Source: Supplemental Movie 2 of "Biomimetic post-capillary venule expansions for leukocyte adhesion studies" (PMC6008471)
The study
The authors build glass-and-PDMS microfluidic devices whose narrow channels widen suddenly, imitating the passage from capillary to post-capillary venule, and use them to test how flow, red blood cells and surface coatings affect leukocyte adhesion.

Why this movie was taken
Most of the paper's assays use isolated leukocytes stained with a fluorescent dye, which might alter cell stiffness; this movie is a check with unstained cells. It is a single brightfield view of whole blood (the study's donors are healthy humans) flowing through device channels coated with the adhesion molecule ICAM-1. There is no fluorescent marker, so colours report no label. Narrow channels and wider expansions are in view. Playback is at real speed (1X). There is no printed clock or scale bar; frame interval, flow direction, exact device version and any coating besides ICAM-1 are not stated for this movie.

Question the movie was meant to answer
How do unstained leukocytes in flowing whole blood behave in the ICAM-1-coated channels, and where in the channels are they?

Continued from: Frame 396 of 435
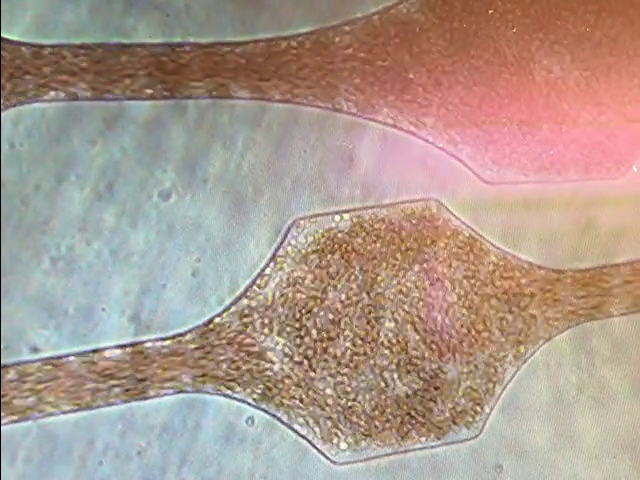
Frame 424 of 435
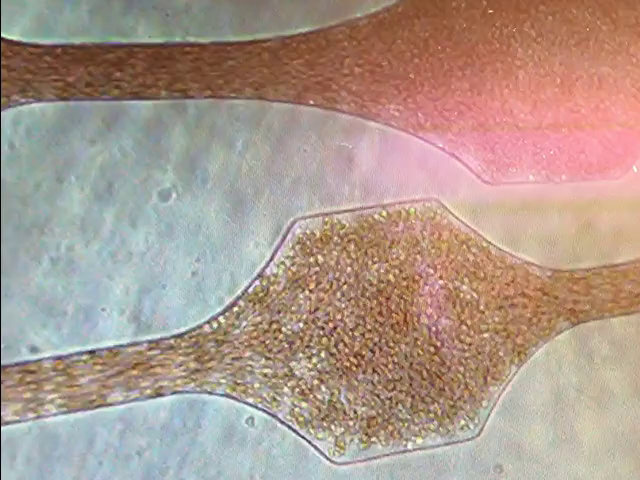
The three round, refractile bodies on the upper wall of the lower expansion, the best leukocyte candidates, bunch until they nearly touch and reach the exit-side corner. There a small cluster, probably containing them, rounds the corner and slides along the exit-side wall toward the neck, where it is lost from view before the end. Slow corner flow would let followers catch up; contacts with ICAM-1 or between the cells could add to this. None of the bunch stays, which further argues against firm arrest. Another bright body rounds the lower inflow-side corner and moves along the lower wall at a similar slow pace, so wall travel occurs on both sides. Bright grains line much of the margin at the end, probably including many red cells.

Meanwhile, another mild low-haematocrit parcel thins the lower chamber and drains toward the exit, where the narrow channel stays pale and streaky. Denser blood expands through mid-chamber behind it, leaving paler blood by the lower exit-side wall, as slower side flow predicts. The upper narrow stretch becomes and stays uniformly dense, so the two channels now differ, weakening my earlier idea of a shared fluctuation in red-cell supply.

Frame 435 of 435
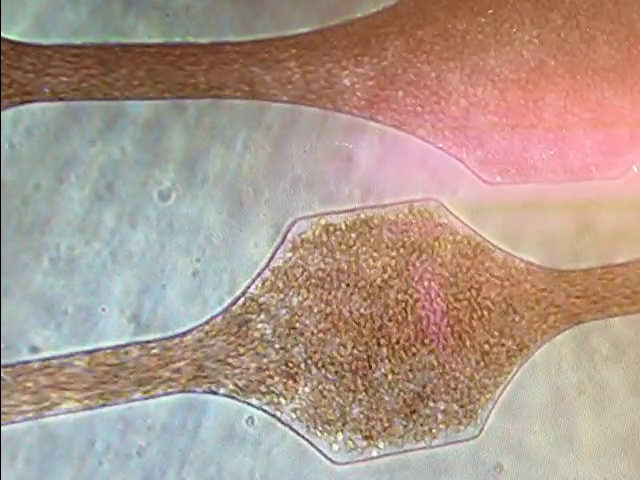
The mild low-haematocrit parcel finishes leaving the lower expansion, and denser blood follows it out. A pale patch in the lower exit-side region slides into the neck, and broad pale streaks pass down the exit channel before it darkens to finer, more even ones. Dense blood spreads from mid-chamber to the exit, while small pale gaps shift to the upper exit-side wall, so red-cell supply remains uneven. In the upper channel, a pale grainy patch nears the neck late on, while the narrow stretch stays dense; it is probably another red-cell-poor parcel.

No new leukocyte candidate settles at the upper exit-side corner, and the clear layer there is nearly empty by the end, so the earlier cluster left nothing held on ICAM-1. Bright, round bodies appear farther and farther along the lower wall and stand out by its exit-side corner at the end, as slow wall travel would predict, though single cells cannot be followed.

Overall, this movie supports likely leukocytes moving slowly along expansion walls, but not firm arrest; without a stated selectin coating, capture may be inefficient.

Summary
Whole blood flows through narrow channels and expansions, where the same flow slows as the channel widens. Red cells fill the core and leave a thin, cell-poor layer at the walls. In other work, leukocytes marginate to the side walls, best just past sudden widenings (PMC2740820), where they could meet ICAM-1.

In the lower expansion, bright, round bodies travelled along the upper and lower walls toward the exit from the start (frames 1–64). Two were marked by arrows during a freeze in playback; both moved on afterwards, and the leader rounded the exit-side corner by about frame 100. Single bodies crossed the upper wall at 304–343 and 334–370, and three more bunched and left along the exit-side wall at 380–418. A sharply bordered red-cell-poor pocket entered by frame 153, crossed by 159, drained through 163–176 and had largely cleared by 188–201. Midstream blood left first and wall-side blood last, and neighbouring streams mixed little. Milder dips followed around frames 225–265, 340–385 and 387–430, probably from uneven red-cell supply upstream.

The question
Largely. Likely unstained leukocytes lie in the cell-poor layer of the lower expansion and move along both its side walls. On a clear run they cross the upper wall in about 40 frames, roughly four times slower than midstream blood, and slow further at the exit-side corners. The authors' caption calls these cells rolling on ICAM-1. The movie fits that but does not prove it: rotation is not resolved, and the red cells beside them are only somewhat faster, so drift in slow wall flow also fits. No body was seen held firmly throughout; one at the upper exit-side corner almost stopped near frame 380, then vanished. Identity is unproven without a label, since platelets, plasma gaps or refractile red cells can look similar. Glare hides much of the upper expansion, and without stained cells or an uncoated channel the effects of dye and ICAM-1 cannot be judged.

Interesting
1. Red-cell density came in parcels (clearest at 153–188; milder at 340–385). In other microchannels, margination was strongest near 20% haematocrit and weaker at 10% and 40% (PMC2740820), so each parcel could raise or lower leukocyte delivery to the wall. I am confident of the parcels, but not of any effect on leukocytes. Test: deliver defined haematocrit pulses and count labelled leukocytes at the wall.

2. Candidates on the same wall moved at unequal speeds: a third moved about twice as fast as the leader (385–397), and a pair that had kept its spacing closed up after frame 389. This could reflect different ICAM-1 contacts, or just distance from the wall and slower flow ahead. I am confident of the bunching; confidence in the cause is low. Test: track them at high speed with depth resolution, with and without LFA-1 and Mac-1 blockade or on uncoated walls.

3. Followed bodies slowed at the exit-side corner, then left (88–100, 343–347, 370–382, 401–418). Slow corner flow may lengthen leukocyte contact time without capturing them. I am confident of the slowing, less so of the cause. Test: map the flow with beads, round the corners, and compare residence times with and without P-selectin.

